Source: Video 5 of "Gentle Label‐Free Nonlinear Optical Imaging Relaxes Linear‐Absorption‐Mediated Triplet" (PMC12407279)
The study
The authors scan unlabelled cells and tissues with near-infrared femtosecond laser pulses and study how this light may harm the sample, using the sample's own optical signals as the readout. Much of the work uses chicken breast; other samples are filmed for comparison.

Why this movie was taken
It is one of the comparison samples, a slice of rat brain imaged ex vivo (4-week Long-Evans rats; 400 µm coronal slices containing the suprachiasmatic nucleus, kept in culture for less than a week). No dye or fluorescent protein is added. One field is scanned again and again with the eSLAM microscope (1110 nm pulses, 5 MHz); the same laser both illuminates the tissue and generates the image. Four signals are overlaid: three-photon autofluorescence (cyan, 417-477 nm), two-photon autofluorescence (yellow, 593-643 nm), third-harmonic generation (magenta) and second-harmonic generation (green). Single panel; the printed clock runs from 0 to 176.4 s over 99 frames, about 1.8 s apart. Laser power and scale are not given for this movie.

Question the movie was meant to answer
Does the signal in any of the channels change during repeated scanning, and if so, in which channels and where in the field?

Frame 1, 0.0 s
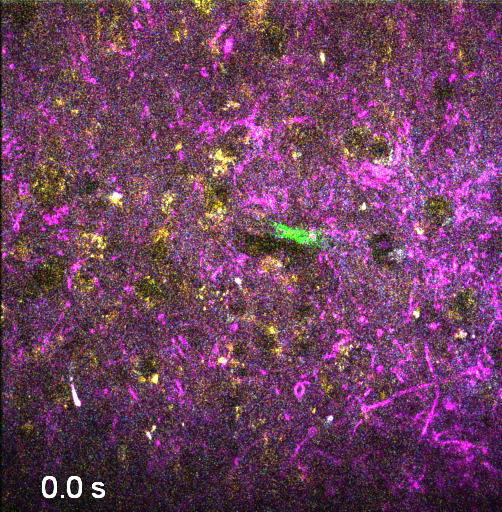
Brain tissue is imaged here by its own molecules: neurons and glia packed in a neuropil of fine processes, crossed by axons and small vessels. Third-harmonic light arises where optical properties change abruptly, especially at lipid-water boundaries, so the thin branching and crossing fibres are probably myelinated axons, and the small ring perhaps one cut across or a swollen sheath. They are denser on one side of the field, suggesting a local fibre-rich region.

Cell bodies appear as dim rounded areas edged by granular two-photon autofluorescence, probably flavins in mitochondria and lipofuscin-like lysosomal granules around weakly fluorescent nuclei. Three-photon autofluorescence, usually largely NAD(P)H, is spread faintly through the neuropil; compact spots emitting in several channels are likely pigment-rich granules or debris. The single second-harmonic band borders an elongated dark space, best explained by fibrillar collagen in a vessel wall beside its lumen.

Repeated scanning will test whether absorbed pulse energy alters these molecules: bleaching would lower autofluorescence, whereas oxidation or new photoproducts could raise it, and structural damage could change the harmonics. At 0 s the slice gives a baseline, with no obvious burn, bubble or spreading bright patch. One frame cannot establish viability, since cutting and culture already stress the tissue.

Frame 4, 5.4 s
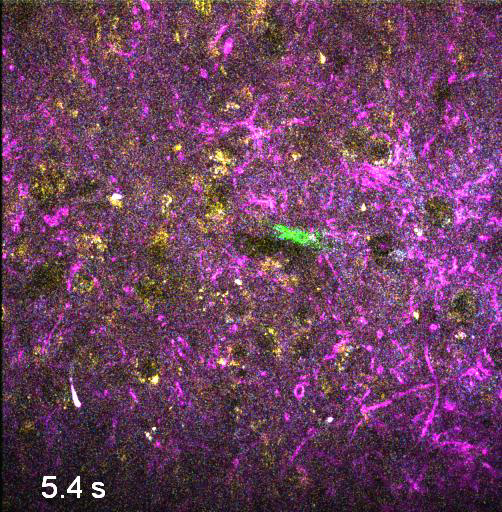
The tissue shows no clear photodamage response over these first scans. The neurons and glia keep their granular two-photon autofluorescence around darker nuclei, no new bright focus appears, and the vessel-associated collagen band keeps its second-harmonic signal and shape, so its fibrils remain ordered.

The fibres stay where they were. Faint stretches, such as the long, probably myelinated fibre beyond its crossing, look stronger or weaker from one scan to the next, but these differences are no larger than the noise of the image. The tissue also wobbles sideways by up to about one pixel. Nothing here requires axons to remodel or the slice to move in depth.

Averaged over the cell-rich side, two-photon autofluorescence is about 2% lower than at the start. That is too little to interpret yet. Bleaching of flavins or other fluorophores should continue it everywhere at once, whereas organelles leaving focus should give scattered losses and gains.

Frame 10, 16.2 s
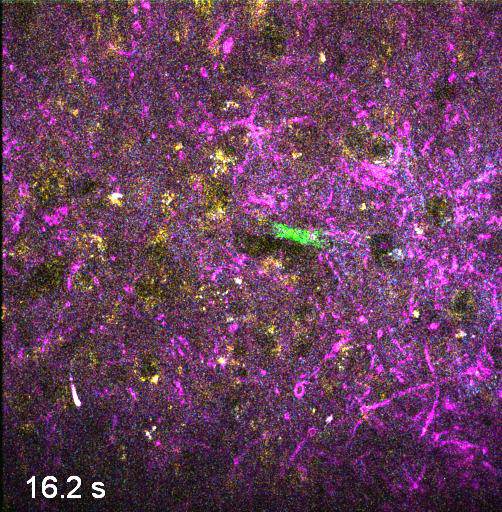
The slice begins to respond to the scanning light, weakly and in both autofluorescence channels. Two-photon autofluorescence falls by about 5-6% across the whole field within 16 s, in bright granules and dim neuropil alike, which fits bleaching of flavins or other weak fluorophores better than granules leaving focus. In the fibre-rich neuropil beyond the vessel's end, three-photon autofluorescence has meanwhile risen by about 4%, too little to see by eye in one scan but already outside its scan-to-scan scatter.

The structures themselves hold still. The branching fibres above the vessel and the fibres of the fibre-rich side differ between scans only within the noise, and the small ring stays closed. The ring could be an axon cut across or a loop or swelling along a fibre.

The vessel's collagen keeps its strong second-harmonic signal, and no bubble, dark lesion or isolated bright focus has formed, so any damage is photochemical and slight.

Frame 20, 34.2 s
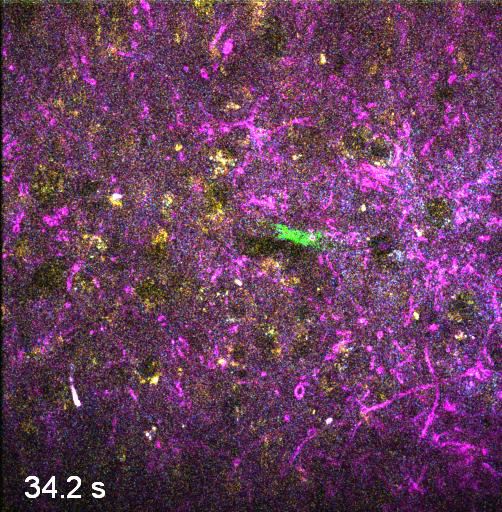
The slice's two autofluorescence signals now move in opposite directions. Two-photon autofluorescence is down by about 8-10% in every part of the field, and the fall is slowing, as expected when a bleachable pool of fluorophores runs down. The loss is nearly proportional in dim neuropil and in bright granules, which loss of focus would not produce. Weaker laser light is also unlikely, because third-harmonic light, which depends more steeply on power, has dropped by only about 2-4%. In brain sections scanned elsewhere, an initial bleaching likewise came first (PMC4208781).

Three-photon autofluorescence is up by about 7% in the fibre-rich neuropil and flat on the cell-rich side. NAD(P)H build-up or newly made blue-emitting products could cause this.

The branching process above the vessel, the ring and the cell bodies keep their form, and the vessel collagen keeps its second-harmonic signal. No burn or bubble has formed.

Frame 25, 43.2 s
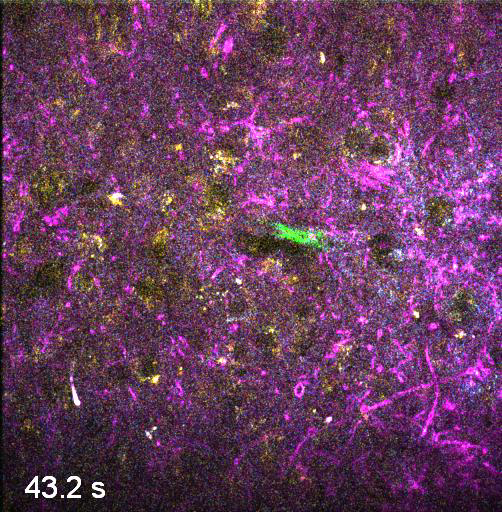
The fibre-rich neuropil keeps gaining three-photon autofluorescence, now about 10% above its starting level, while the cell-rich side has not gained at all. The rise is diffuse: it lies between and around the cells, with no isolated flare and no spreading bright focus.

Two-photon autofluorescence has fallen by about 11% on the cell-rich side, where granules dim in many cells together although the brightest stay visible. On the fibre-rich side its fall has levelled off near 8%. Bleaching fits this shared decline best, and it means that granules fading in single cells need no separate explanation.

Two neighbouring cell bodies beside a dense fibre bundle still show dark nuclei, with no obvious swelling or shrinkage, and the vessel collagen keeps its ordered second-harmonic signal. The process above the vessel has several arms meeting at a thicker node, so it could be a glial cell or overlapping fibres rather than one myelinated axon.

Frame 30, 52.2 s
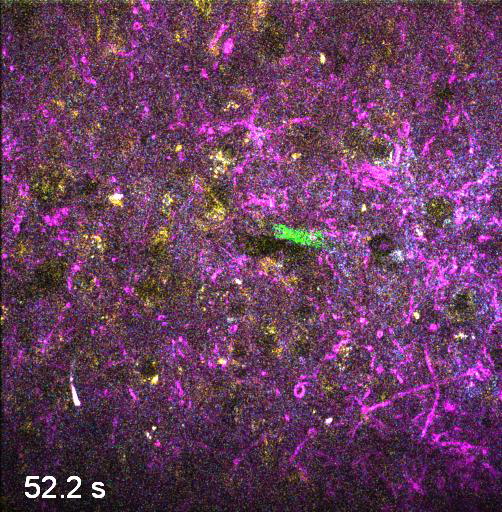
The fibre-rich neuropil continues its slow gain in three-photon autofluorescence, about 11% above the start at 52 s. The neuropil around the vessel has gained about 5% and the cell-rich side about 1%, so the response is graded across the tissue. Two-photon autofluorescence is falling much more slowly than before, at about 12% below its starting level on the cell-rich side, as if most of the easily bleached fluorophores were already spent.

The cell just beyond the vessel's end has a sharply bounded dark body with a third-harmonic spot inside, perhaps a nucleus with its nucleolus. Its interior emits far less three-photon light than the neuropil around it, which fits a nucleus poor in NAD(P)H. Its outline shows no swelling or blebbing. The compact bright body beside it has gained about 15% in three-photon autofluorescence since the start, so it may share the response of the neuropil.

The fibres, the small ring and the vessel collagen keep their form and signal.

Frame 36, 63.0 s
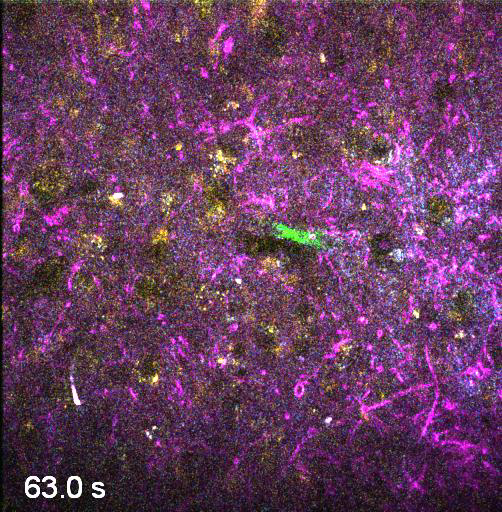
The fibre-rich neuropil gains three-photon autofluorescence faster than in the preceding scans, reaching about 14% above its starting level at 63 s. The neuropil around the vessel is up by about 7%, and the cell-rich side shows a first slight rise of about 3%. A gain that appears in both places but is much larger in one suggests one photochemical or metabolic response driven at different strengths, perhaps because fluorophores or light dose differ locally.

Two-photon autofluorescence has nearly stopped falling, at about 12% below the start on the cell-rich side and 9% on the fibre-rich side. The two signals therefore follow different time courses and probably report different molecules.

The cell beyond the vessel's end keeps its dark body and internal spot, and the process above the vessel keeps its arms. The near end of the long fibre carries finer arms around a bright node, so it may be a glial process or several overlapping fibres rather than a single myelinated axon. The vessel collagen keeps its second-harmonic signal.

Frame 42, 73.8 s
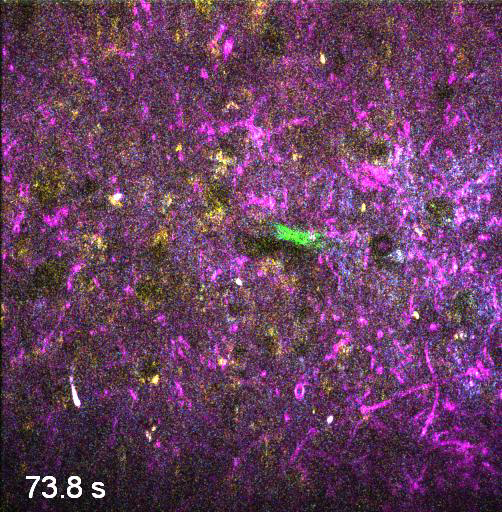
The light-induced rise is now well established in the fibre-rich tissue, whose three-photon autofluorescence is about 18% above its starting level at 74 s and still climbing. The neuropil around the vessel is up by about 10% and the cell-rich side by about 5%. Nothing saturates, spreads from a point or bursts, so the tissue answers diffusely rather than at a few strongly absorbing grains.

Two-photon autofluorescence sits near its low point, about 9% below the start on the fibre-rich side and 12-13% below it on the cell-rich side. The granules in cell bodies dim with their surroundings, which fits bleaching of flavins or lipofuscin. Differences between individual granules from scan to scan are within the noise.

The cell beyond the vessel's end, the process above the vessel, the crossing fibres and the closed ring keep their form. The vessel collagen keeps its ordered second-harmonic signal, so the photochemistry has not visibly disturbed structure.

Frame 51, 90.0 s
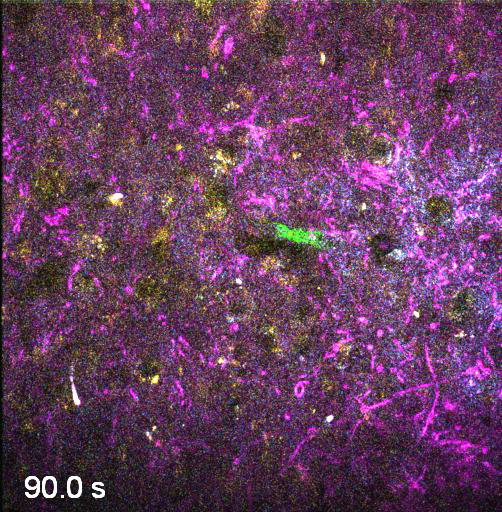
The fibre-rich tissue now glows visibly more in three-photon autofluorescence, about 23% above its starting level at 90 s. The neuropil around the vessel is up by about 12% and the cell-rich side by about 6%.

A second change begins here. On the fibre-rich side two-photon autofluorescence stops falling and turns up, from about 9% to about 6% below the start, while the cell-rich side stays about 13% down. In other work, damaged brain tissue emitted new fluorescence from blue to red after its initial bleaching (PMC4208781). Photoproducts with a broad spectrum could therefore explain why both channels now rise together here; NAD(P)H alone, which emits in the blue, would not.

The compact body beside the cell at the vessel's end is also brighter, up by roughly a quarter in three-photon autofluorescence and clearly above its start in two-photon light. The gain has built up over many scans, so it is not a brief entry into focus. Third-harmonic light has drifted down by about 4%. The vessel collagen keeps its second-harmonic signal, and no burn or bubble has formed.

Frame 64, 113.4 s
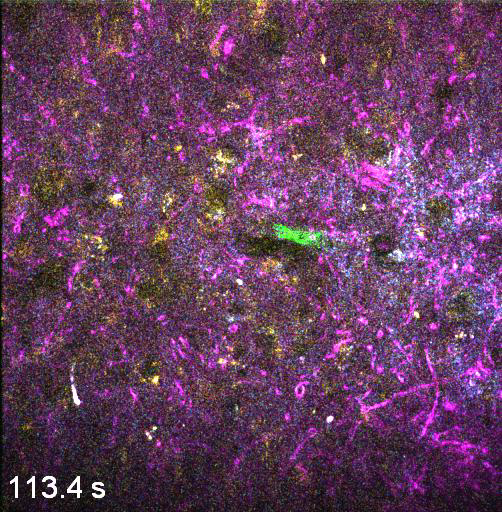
The fibre-rich tissue keeps brightening in three-photon autofluorescence, from about 23% to about 28% above its starting level over these 23 s, although more slowly than between 45 and 90 s. The neuropil around the vessel is about 13% up and the cell-rich side about 8%, so the response is strongest beyond the vessel's end but not confined there.

NAD(P)H building up in stressed neuropil or blue-emitting oxidation products could both cause this rise. The partial recovery of two-photon autofluorescence on the fibre-rich side holds, which leans toward products with a broad emission; no recovery period tests it. The diffuse pattern, without flaring granules, argues against heating at a few strong absorbers.

The compact body beside the dark cell is now almost 40% brighter in three-photon light than at the start. Third-harmonic light is about 5-6% down on both sides, a slow loss that could come from drift, slightly lower power or altered lipid boundaries. The vessel collagen keeps its second-harmonic signal, and no burn or bubble has formed.

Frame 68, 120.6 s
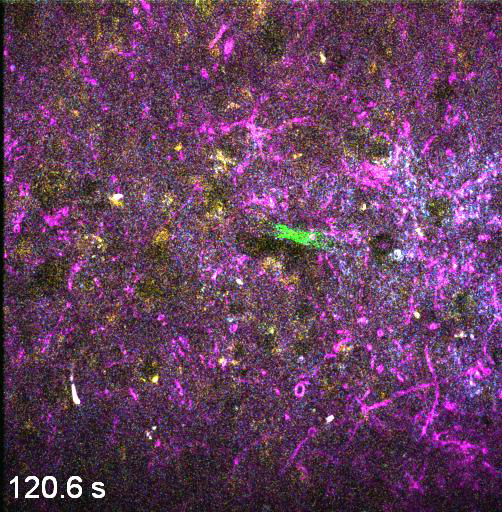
The fibre-rich tissue gains further three-photon autofluorescence over these 7 s, reaching about 31% above its starting level, so the response has not levelled off. The neuropil around the vessel is about 15% up and the cell-rich side about 10%. Two-photon autofluorescence stays about 14% below the start on the cell-rich side and about 6% below it on the fibre-rich side, so the cells there keep their bleached state while the neuropil beyond the vessel partly recovers.

The fibres do not visibly change. The process above the vessel, the thin fibres among the cells and the dark cell at the vessel's end differ from the previous scans only within the noise.

The compact body beside the dark cell shows a rounder, hollow-looking outline in this scan. In such a grainy image a single scan is weak evidence for a vesicle, but the body stays brighter than at the start. The vessel collagen keeps its second-harmonic signal.

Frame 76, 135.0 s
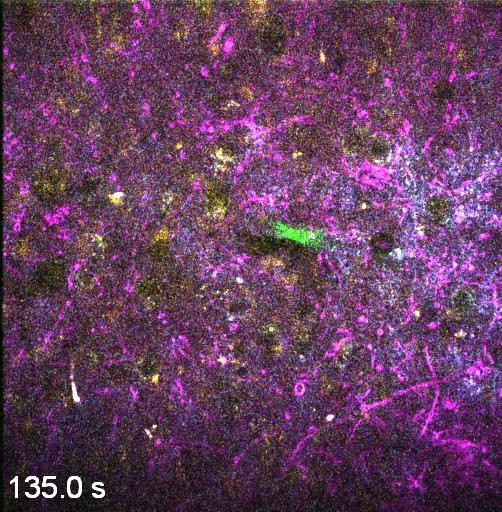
The fibre-rich tissue is still building up three-photon autofluorescence, now about 34% above its starting level, with a further 3% added over these 14 s. The neuropil around the vessel is about 17% up and the cell-rich side about 11%. A response that goes on growing as scans accumulate suggests that each scan adds product, as a photochemical reaction would, although a steady shift toward reduced NAD(P)H could look the same.

Two-photon autofluorescence on the fibre-rich side recovers further, to about 3% below the start, whereas the cell-rich side remains about 13% down. New fluorescence probably overtakes bleaching only where the three-photon gain is large.

The compact body looks solid again, so its hollow outline at 120 s was probably noise. The dark cell, the fibres and the collagen's second-harmonic signal keep their form, and no burn or bubble has formed.

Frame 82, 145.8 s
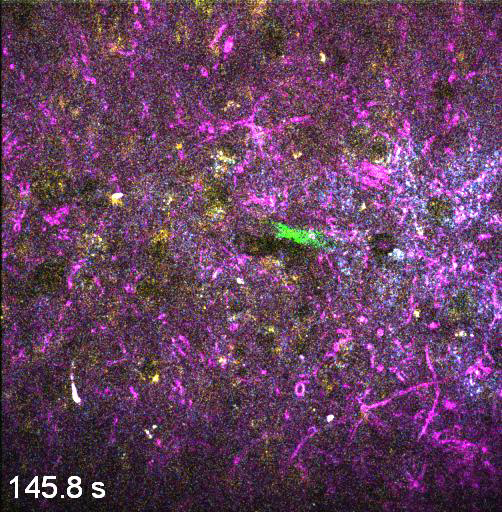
The fibre-rich tissue reaches about 35% above its starting three-photon autofluorescence, a further gain of about 2% in 11 s. The cell-rich side has gained too, by about 12%, and the neuropil around the vessel by about 18%. The response is therefore graded over the tissue, with its maximum beyond the vessel's end.

The gain does not simply follow the fibres. The corner crossed by the long fibre is dense in third-harmonic fibres but gains little, while the neuropil that already emitted the most three-photon light gains most. A richer supply of fluorophores or metabolically active neuropil, or a stronger beam there, fits this better than axon density alone.

Two-photon autofluorescence stays about 3% below the start on the fibre-rich side and 14% below it on the cell-rich side. The cell beyond the vessel's end keeps its dark rim and internal third-harmonic spot, the collagen keeps its second-harmonic signal, and no burn or bubble has formed.

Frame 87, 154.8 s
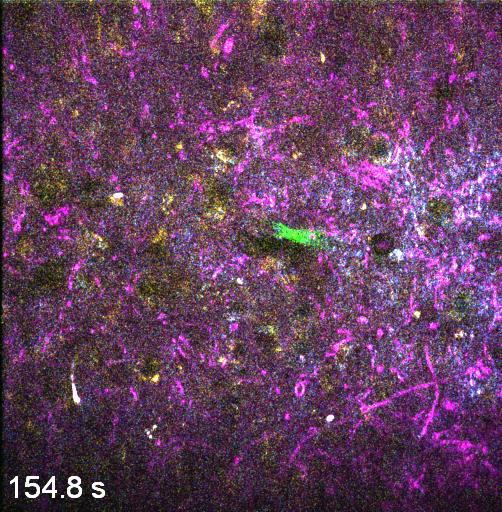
The fibre-rich tissue continues its slow rise in three-photon autofluorescence, to about 37% above the starting level at 155 s. There is no plateau yet, so the molecules behind the signal are still accumulating faster than they bleach. The neuropil around the vessel is about 20% up, and the cell-rich side stays near 12%.

Two-photon autofluorescence remains about 3% below the start on the fibre-rich side and about 14% below it on the cell-rich side. Granule clusters above and beside the vessel show no recovery beyond the scan-to-scan scatter, so bleaching of flavins or lipofuscin still explains their dimming.

The compact body beside the dark cell is more than 40% brighter in three-photon light than at the start. The dark cell and the fibres keep their form, the vessel collagen keeps its second-harmonic signal, and no burn or bubble has formed.

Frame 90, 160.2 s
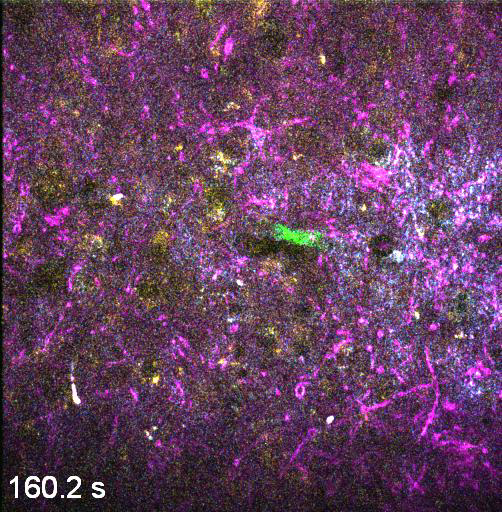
The fibre-rich tissue stays about 38% above its starting three-photon autofluorescence; 5 s is too short to see the slow rise clearly. The neuropil around the vessel is about 20% up and the cell-rich side about 14%, so the faint extra three-photon light on that side belongs to the same graded response rather than being noise alone.

Two-photon autofluorescence is unchanged, about 14% below the start on the cell-rich side and 3% below it on the fibre-rich side. Third-harmonic light is about 7-8% down in both places. Such an even loss is not what selective damage to myelinated fibres would give.

The process above the vessel, the small ring and the cell at the vessel's end do not visibly change. The collagen band keeps a strong second-harmonic signal over its length, the brightest two-photon granules persist, and no burn or bubble has formed.

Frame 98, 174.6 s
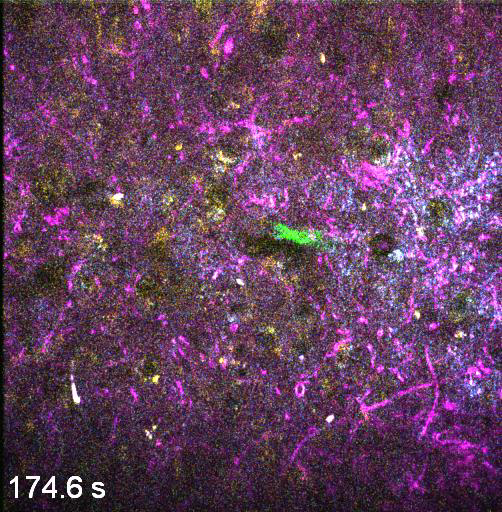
The fibre-rich tissue approaches the end of the series still gaining three-photon autofluorescence, about 40% above its starting level and about 2% more than 14 s before. Growth is slower than at mid-series, so product formation may be nearing balance with bleaching, but no plateau is reached. The neuropil around the vessel is about 21% up and the cell-rich side about 13%.

Two-photon autofluorescence on the fibre-rich side has climbed back to within about 1% of its start. In that tissue the early bleaching is now almost masked by new fluorescence, whereas the cell-rich side stays about 15% down.

The dark body of the cell beyond the vessel's end has not joined the rise, although the neuropil around it has brightened strongly. Other work on brain tissue likewise found no gain in nuclei (PMC4208781), which fits a reaction of lipid- or cofactor-rich material. The collagen keeps its second-harmonic signal, the fibres keep their form, and no burn or bubble has formed.

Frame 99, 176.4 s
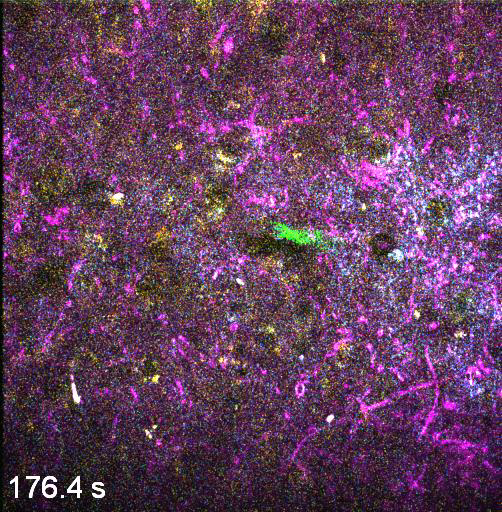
The slice does not visibly change in this last 1.8 s. Three-photon autofluorescence in the fibre-rich neuropil ends about 40% above its starting level. The image is grainier here, probably because fewer scans are averaged, so the stronger-looking speckle is not new signal. The cell beyond the vessel's end keeps its dark body and internal third-harmonic spot.

Over the whole film the three-photon rise built up from the first tens of seconds without a plateau, strongest beyond the vessel's end and weaker toward the cell-rich side. Two-photon autofluorescence fell by about 10% everywhere in the first 45 s, then recovered on the fibre-rich side only. Bleaching followed by formation of broad-spectrum oxidation products would explain both, but NAD(P)H build-up may contribute, and without an unscanned control neither is proven.

Third-harmonic fibres kept their form and lost only several per cent of signal. The vessel collagen kept its second-harmonic signal, and no burn or bubble formed, so the photochemical change stopped short of visible structural damage.

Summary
This brain slice is imaged by its own molecules. Third-harmonic light comes largely from lipid-rich boundaries, probably including myelinated axons. Two-photon autofluorescence marks granules around dark nuclei, probably flavin-containing mitochondria and lipofuscin. Three-photon autofluorescence usually reports NAD(P)H. Collagen in a vessel wall probably gives the second-harmonic band.

From 0 to 176 s the tissue keeps its structure while its fluorescence changes. Three-photon autofluorescence rises steadily from the first tens of seconds, to about 10% above the start at 43 s, 23% at 90 s and 40% at the end in the neuropil of the fibre-rich side, with no plateau. It rises by about 20% around the vessel and by about 13% on the cell-rich side. Two-photon autofluorescence falls by about 8-11% over the field in the first 45 s, then recovers almost fully on the fibre-rich side and stays about 15% down on the cell-rich side. Third-harmonic light drifts down by 5-8%. Fibres and cells that seem to come and go between single scans do so within the noise; the only clear movement is a sideways wobble of about a pixel. Collagen keeps its signal, and no burn or bubble forms.

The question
Yes. Three-photon autofluorescence rises, most strongly in the neuropil beyond the vessel's end and progressively less toward the cell-rich side. The rise is diffuse, without the flaring granules of the kidney-tissue film or the cavities of the chicken-breast film. Two-photon autofluorescence does not rise above its start: it first falls almost in proportion to local brightness, which fits bleaching, and regains its level only where the three-photon gain is large. Third-harmonic light falls slightly and evenly; the second-harmonic band is essentially stable. The percentages refer to displayed brightness, so true changes may differ. Unknown power and the lack of an unscanned control prevent assigning a cause.

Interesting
First, the three-photon gain is graded, and it follows neuropil that was already bright in that channel better than it follows the fibres; a fibre-dense corner gains little. The pattern is sure, the cause is not: local fluorophores or an uneven beam could both produce it. Rotating the slice under the same beam, then staining for myelin and mitochondria, would separate these.

Second, bleaching comes first and new fluorescence follows in both channels on the fibre-rich side. In other brain tissue, scanning produced stable fluorescent compounds emitting from blue to red after an initial bleaching, with lipid oxidation suggested as the source (PMC4208781). Here the dark body of the vessel-end cell does not gain while its surroundings do, as nuclei did not there. NAD(P)H build-up remains possible. Lifetime imaging, a dark recovery period and a fixed slice would test it: oxidation products should still form and persist in fixed tissue.

Third, a compact body beside that cell brightens steadily, by about 40% in three-photon and 20% in two-photon light. Because the gain builds up over the whole film, a real accumulation is more likely than a chance entry into focus. It could be a pigment- or lipid-rich inclusion, perhaps in a microglial or perivascular cell. Spectral z-stacks followed by lipid and Iba1 staining would help.

